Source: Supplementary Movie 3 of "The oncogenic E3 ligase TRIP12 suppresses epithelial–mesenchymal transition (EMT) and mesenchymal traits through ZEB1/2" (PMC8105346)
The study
The authors lower or raise TRIP12 in MCF10A, a non-tumour human breast epithelial cell line, and test what this does to cell adhesion genes, cell shape and cell movement.

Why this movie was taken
It is one of four conditions compared in a wound-healing (scratch) assay. These cells carry a control shRNA (shControl), so their own TRIP12 is not knocked down, plus a retroviral LHCX-TRIP12 construct that makes extra TRIP12. A cell layer was scratched with a 10 µl pipette tip, washed, and kept in serum-free medium with additives. Single panel, greyscale transmitted light, no fluorescent marker; this is the version without cell tracks. 10X magnification; the red scale bar at bottom right is 100 µm. The methods give one image every 0.5 h until wound closure; no clock is printed in the frames.

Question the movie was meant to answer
When cells with extra TRIP12 face a scratch, how do they move: in what direction, how fast, and as a sheet or as separate cells?

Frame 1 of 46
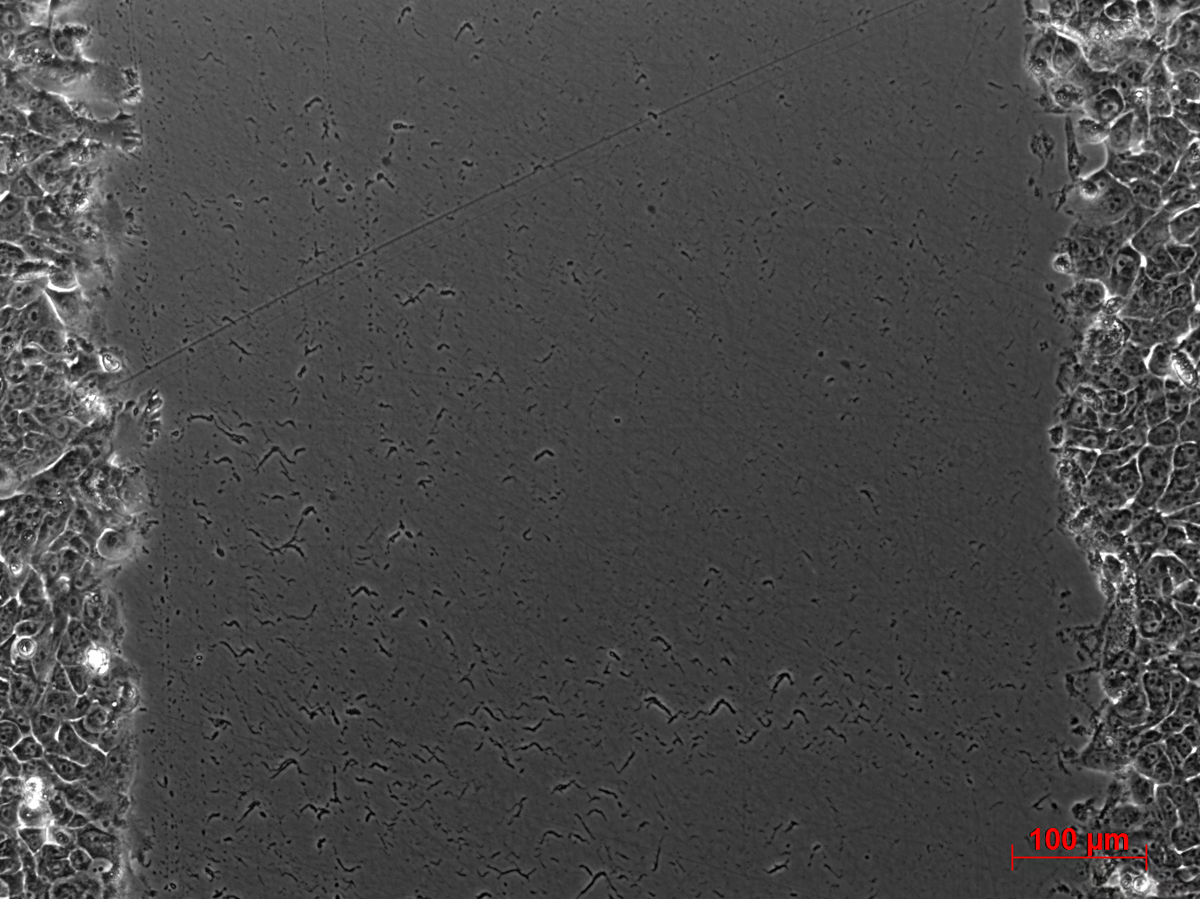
MCF10A cells form an epithelial monolayer in which E-cadherin junctions bind each cell to its neighbours and integrins anchor it to the substrate. Around each gap, the packed, cobblestone cells still touch along most of their borders, so extra TRIP12 has not by itself dispersed the confluent layer.

Scratching removes neighbours on one side. In epithelia generally, the freed edge cells then polarise through Rac-driven actin assembly, push out lamellipodia and pull followers along through their junctions. TRIP12, a mainly nuclear ubiquitin ligase, could alter this by changing the levels of proteins that control adhesion genes. The test is whether the cells with extra TRIP12 advance as a linked sheet or separate, and how fast and straight they go.

The layer is now freshly wounded: about 700 µm of substrate lies between the margins with no intact cells on it, only fine fragments that are probably tip marks or cell and matrix remnants. Both edges are ragged, with rounded, bright cells that are probably injured or loosened. A few thin, fan-like flaps reach from one margin; they could be early lamellae or cells torn and smeared by the tip, and only their later movement can tell. The edge shows no organised advance yet.

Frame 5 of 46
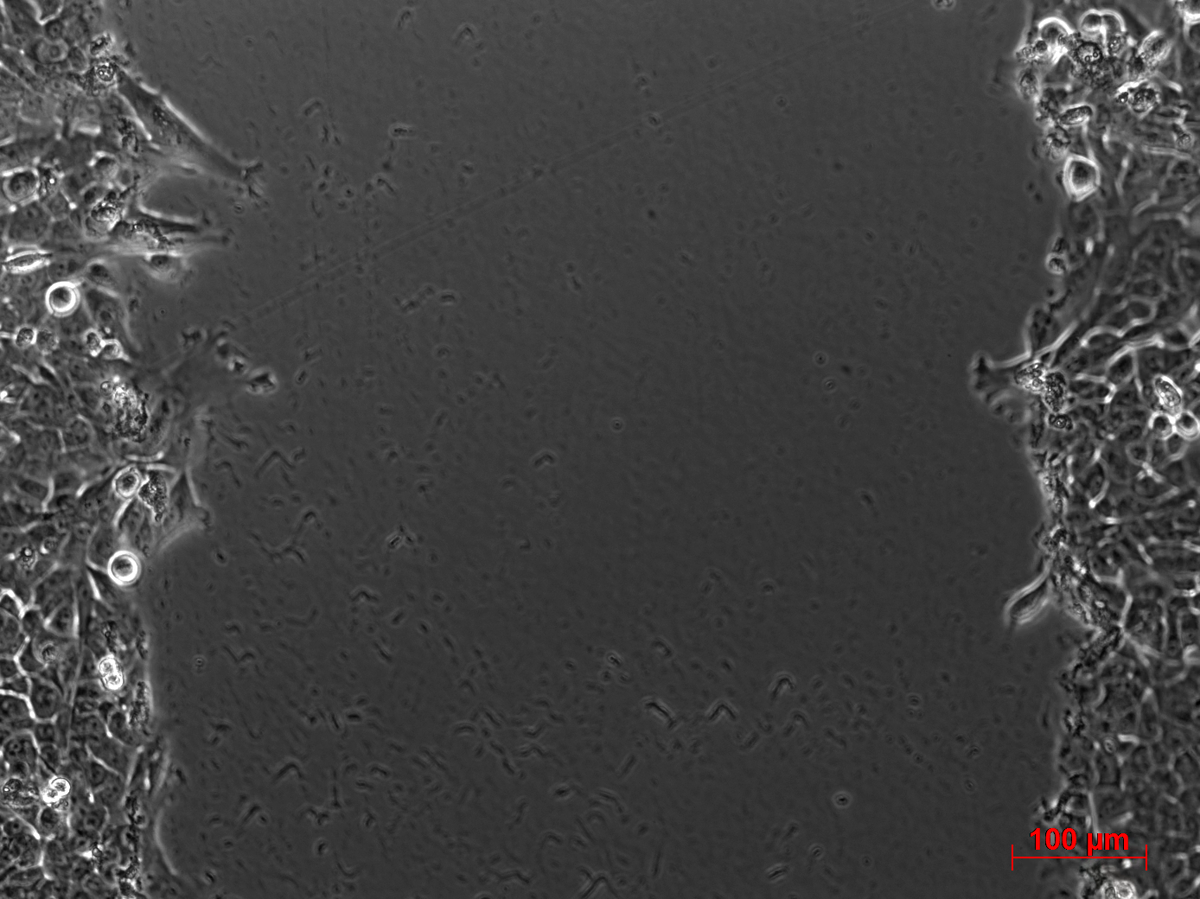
The edge cells have polarised and begun crawling into the wound, led by scattered pioneers rather than an even front. The fan-like flaps now look like living lamellae: they persist, ruffle and push forward, with the farthest tips gaining roughly 90 µm in about 2 h at the stated interval. Rac-driven actin assembly and new integrin adhesions probably power this. Their cell bodies remain joined to the layer, and some cells behind them lengthen toward the gap, which suggests that pull passes through intact junctions. No cell has clearly migrated free.

The margins respond unequally: the opposite edge has barely advanced. There, one cell threw out a thin process over 100 µm long, then drew most of it back within one interval, probably because its front adhesions failed while actomyosin kept contracting.

More bright, round cells now lie in and near both margins; they could be dividing or detaching. This movie alone cannot attribute the pioneer behaviour to TRIP12.

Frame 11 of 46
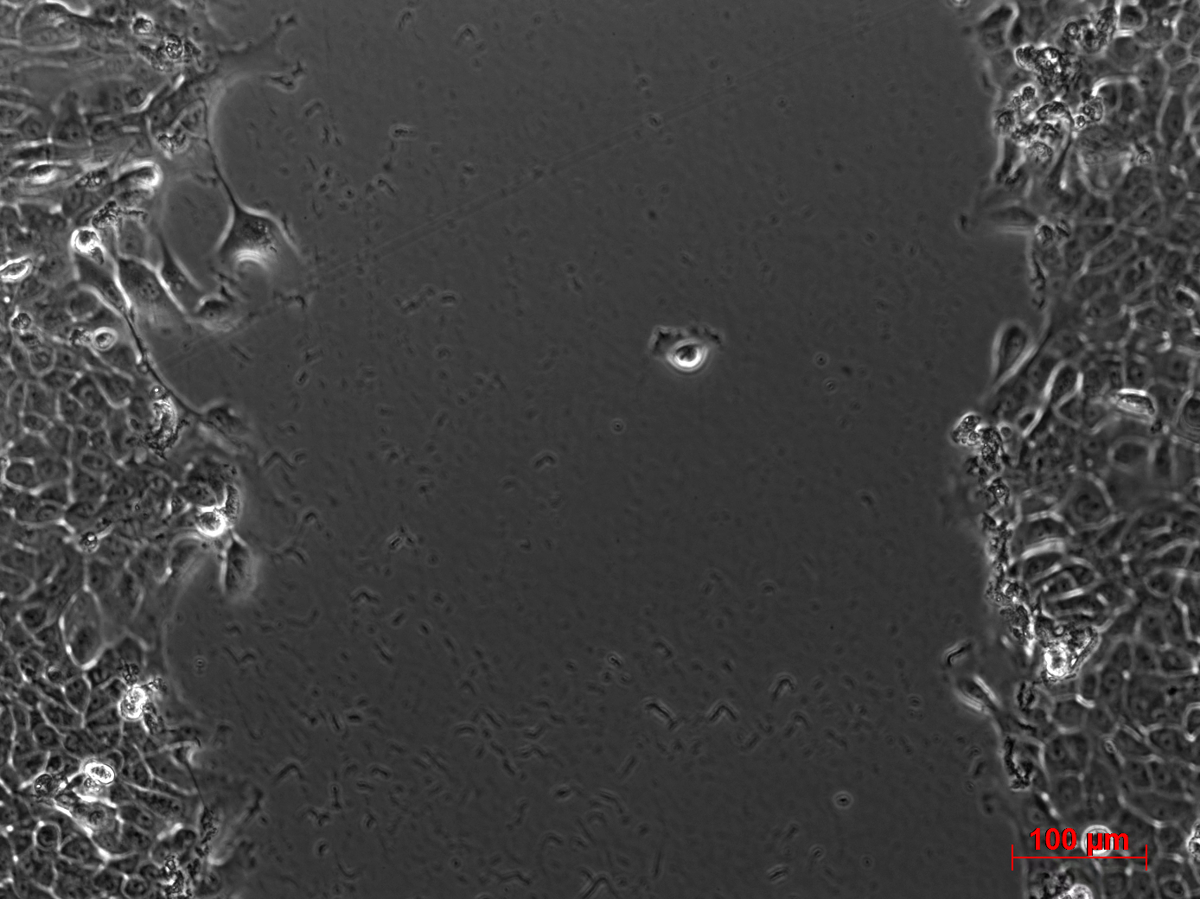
The wound edge now sheds single cells while the sheet behind creeps forward, so both modes of movement run at once. On the slower margin, one cell stretched into the gap for about 1.5 h on a long tether, shortened, then broke free. What is probably the same cell now crawls alone near mid-wound, its ruffled lamella facing its direction of travel, having covered roughly 80 µm in the last half hour. Actomyosin pull probably overcame its last cadherin contacts.

Separation is not always lasting: another cell left this margin, spent about an hour free, then returned to touch it, so it probably could still form junctions.

On the other side, the central pioneer lamella extended, then withdrew. A neighbouring leader turned along the wound and trails a thin tether, so direction is poorly sustained. Behind them, cobblestone cells stay joined, and much of the opposite margin has advanced only about 40 µm in 3 h.

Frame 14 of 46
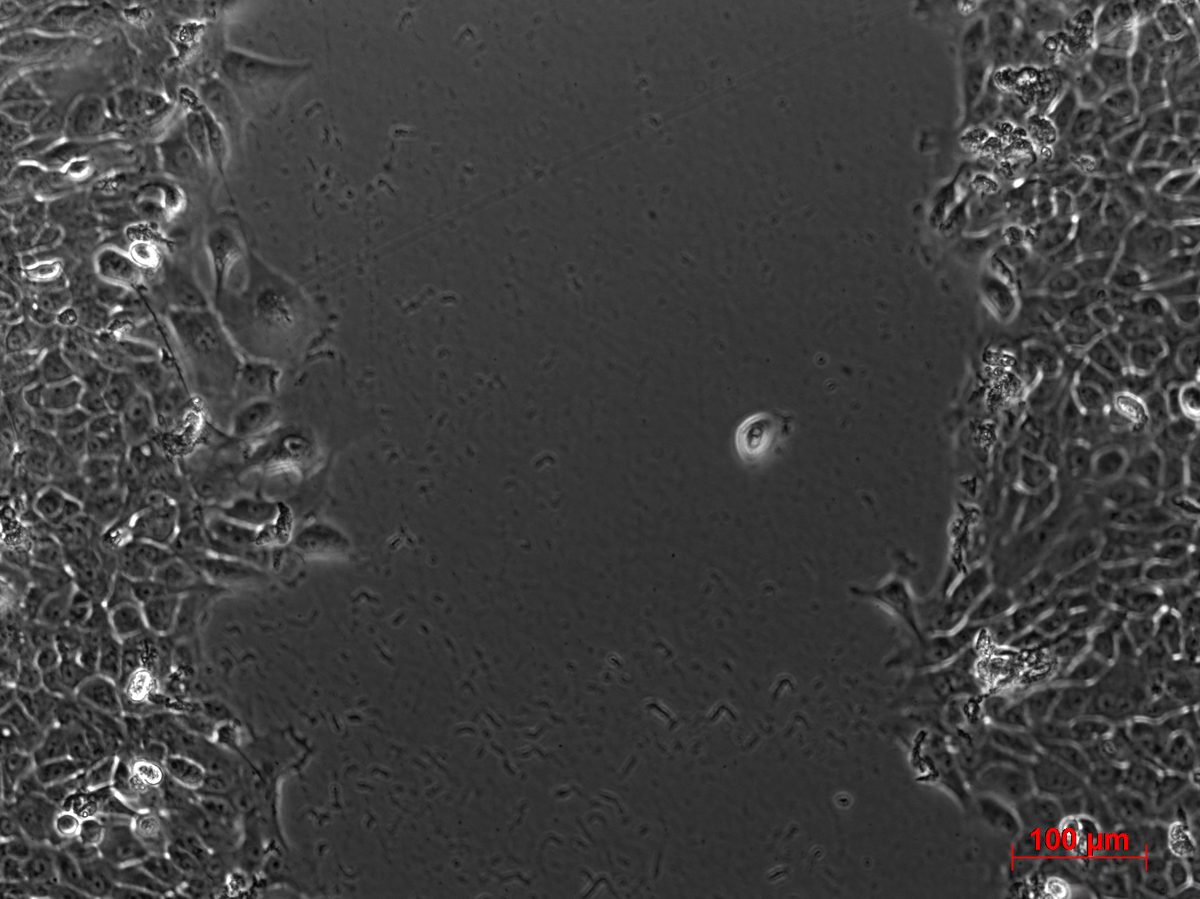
The pioneers are now bringing the sheet with them. On the faster margin, the tethered leader flattened into a broad cell, and neighbours filled the bay behind it until they met again. Just along that edge, several cells pushed out together and advanced about 60-80 µm in 1.5 h while still touching. Re-formed cadherin contacts probably let traction at the front reach the followers.

The formerly slow margin has accelerated: much of it gained about 30 µm, and one stretch about 60 µm. Beside that stretch, a branched pioneer protrudes, and the cells behind it have changed from cobblestone to elongated files pointing toward it, consistent with tension passing through junctions.

The lone cell crawls fast but not straight. It moved away from this margin, then turned back toward it, travelling roughly 200 µm for about 80 µm net. Its compact, bright body suggests weak spreading. Without neighbours to orient it, its front probably repolarises easily. Extra TRIP12 therefore still permits collective advance here.

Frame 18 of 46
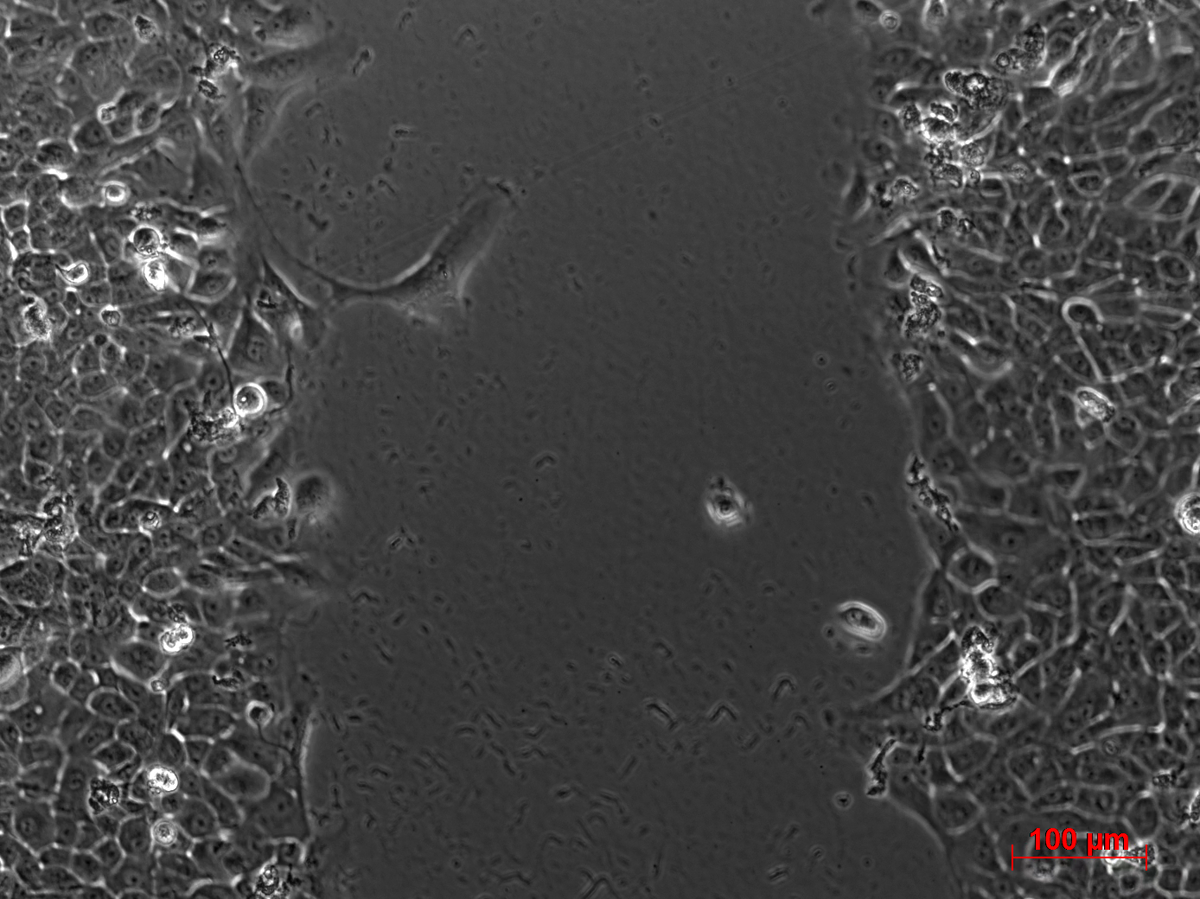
The two modes of movement are now diverging: a pioneer breaks away, yet the sheet advances without it. The branched cell on the formerly slow margin stretched for about an hour, then lost its tether and now crawls alone, covering about 65 µm per half hour. This corrects my reading of it as a leader. The cells behind it look more polygonal, as if tension was released, but their edge still gained about 30-60 µm, so many edge cells probably generate traction.

The earlier lone cell returned to this margin, touched it for 0.5-1 h while sliding along it, then apparently left again. Its contacts were probably too brief to mature into stable cadherin junctions.

Opposite, the broad leader's lamella advanced roughly 150 µm, curving along the wound, while its narrowing tail still holds the layer. Few followers accompany it, so its link now looks more like a tether than a tow. Below it, the front drew back slightly while a neighbouring bay filled in, evening out the edge.

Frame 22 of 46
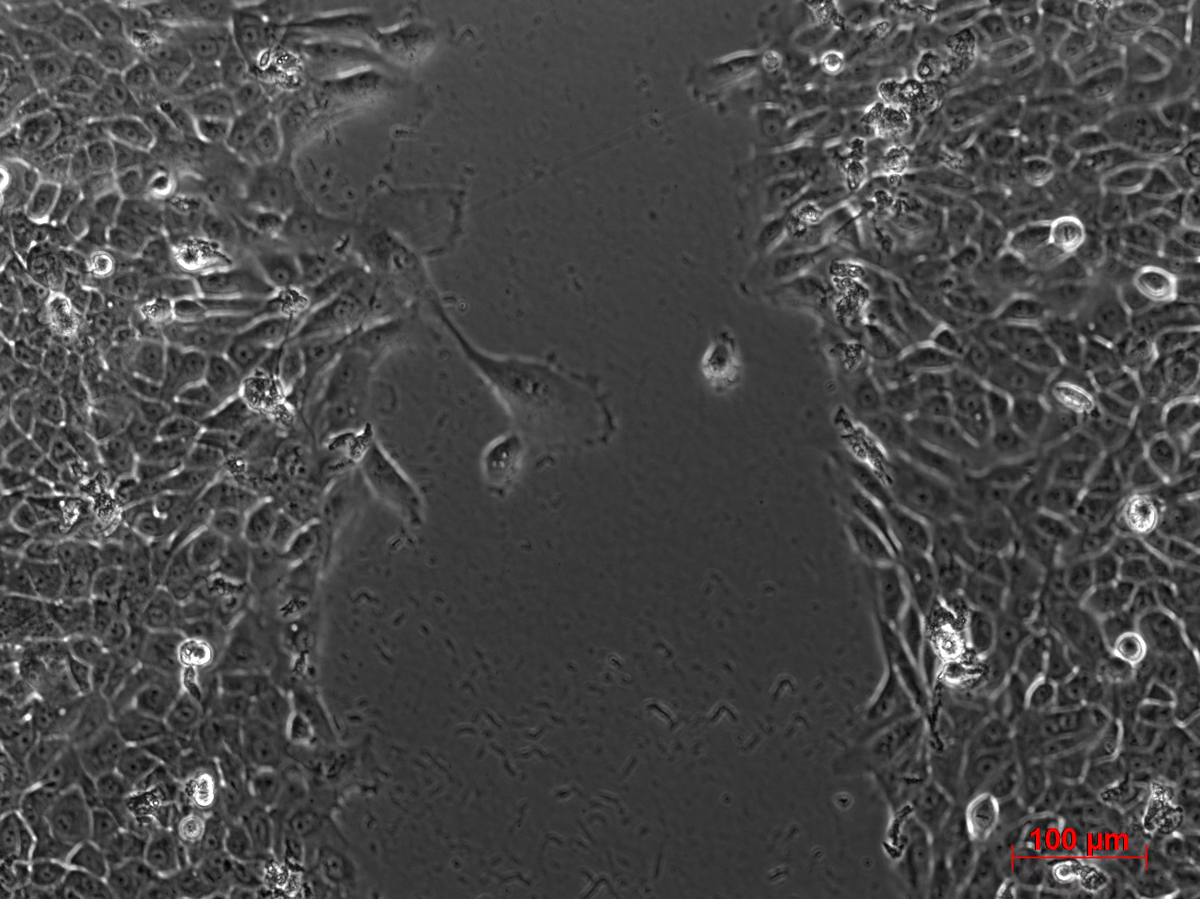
The tethered leader now has company: cells behind it have crawled out, so its link has become a loose chain, and I was too quick to call it only a tether. The leader gave up its course along the wound and turned back the other way over about 1 h. A cell near its base spread its own lamella, and another left the margin and now touches the leader. Weak contacts probably allow this stop-start following.

One lone cell reached the opposite margin and vanished as a separate cell within one interval, probably spreading into the sheet. The other crawled about 105 µm along the wound, then slowed.

Both sheets kept advancing, the opposite margin by about 50-70 µm over much of its upper half but less lower down. There, edge cells changed from polygonal to slender files along the border, probably stretched by uneven advance or edge tension, yet still touching. Extra TRIP12 thus remains compatible with detachment, chain movement and sheet advance together.

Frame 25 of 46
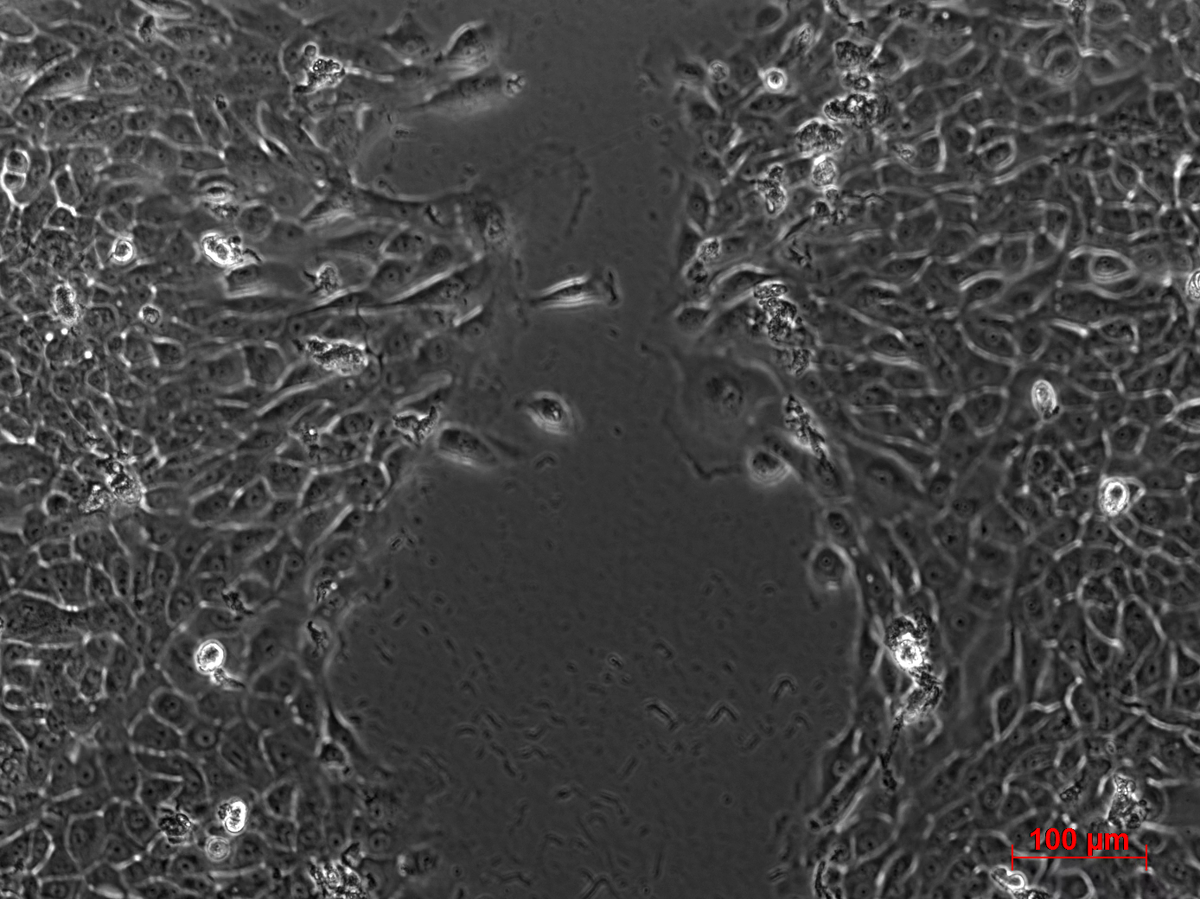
The wound is now closing mainly by sheet advance, while single cells cross it and meet the opposite edge. Around the former chain, the sheet gained about 70 µm in 1.5 h behind a cell with a broad lamella, and elongated followers stay joined behind it. The opposite margin gained about 50 µm at this level, but both sheets moved little lower down.

The leader's tether broke within an hour. It crossed, then spread a wide lamella against the opposite margin, so the chain did not hold; integrin traction probably outlasted its cadherin link. Its companion left it, rounded up and turned back. The other lone cell crossed the other way, rounded, then elongated with its front facing back across the gap, again suggesting easy repolarisation.

On the opposite margin, some slender edge cells broadened as the border bulged, probably as edge tension eased. Within that sheet, a bright round cell became a pair, then flattened, so at least some round cells are dividing, and division may add cells behind the front.

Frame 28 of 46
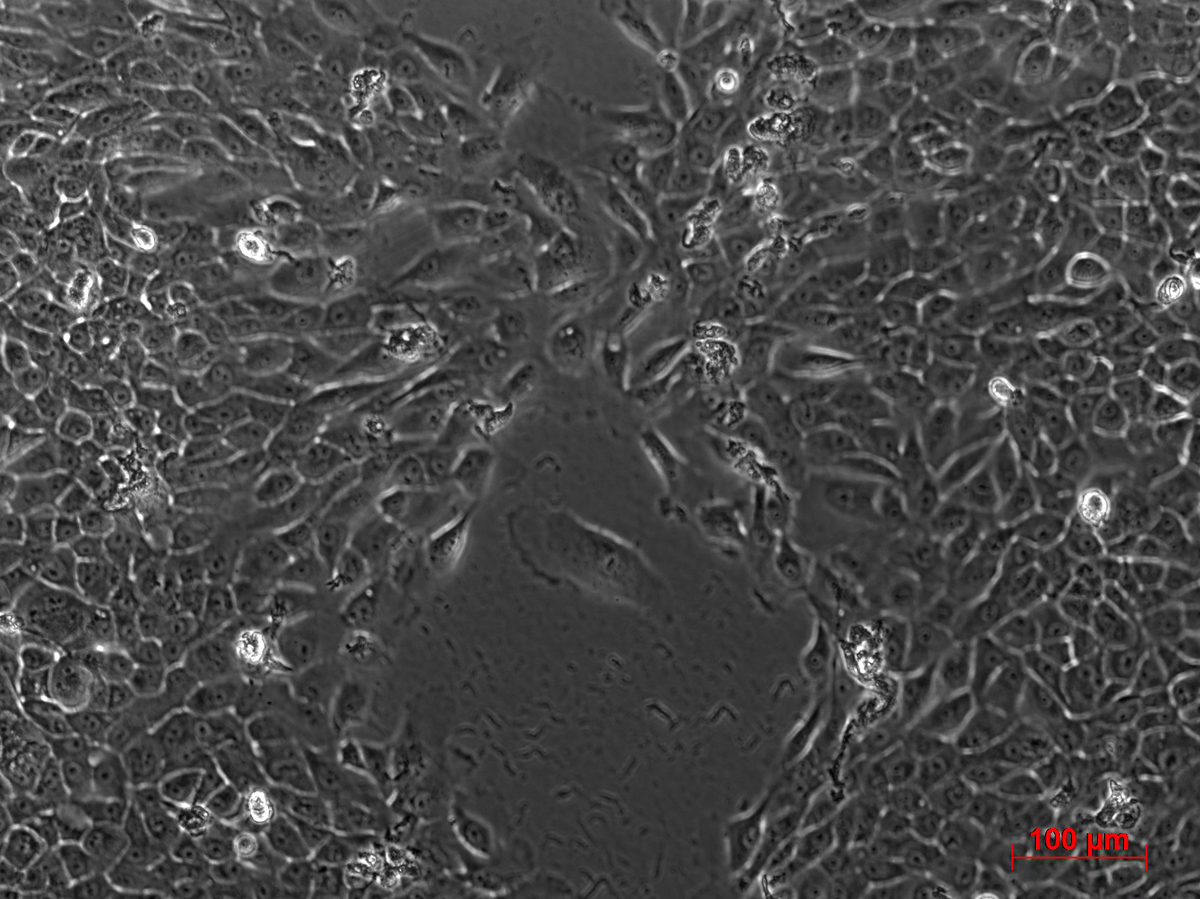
The two sheets have met, closing the upper wound into a cellular bridge with open gaps on either side. A gap of about 130 µm narrowed to roughly 40 µm in an hour, then disappeared in the next interval. The facing cells now lie border to border without broad lamellae, consistent with contact inhibition of locomotion. Many remain elongated, and these images cannot show whether cadherin junctions have matured.

Clumps riding on both sheets moved inward about 50 µm near the bridge, and marked cells farther back moved about 20-30 µm. Followers are therefore translating with the front, not just edge cells flattening. The lower margins, nearly stalled before, gained about 35-60 µm.

The lone cells touched near mid-gap, and at least one seems to have joined the bridge. The former leader had not settled at the opposite margin: it crawled back into the wound on a thinning tail, which released, and now faces the other margin alone, again showing weak retention.

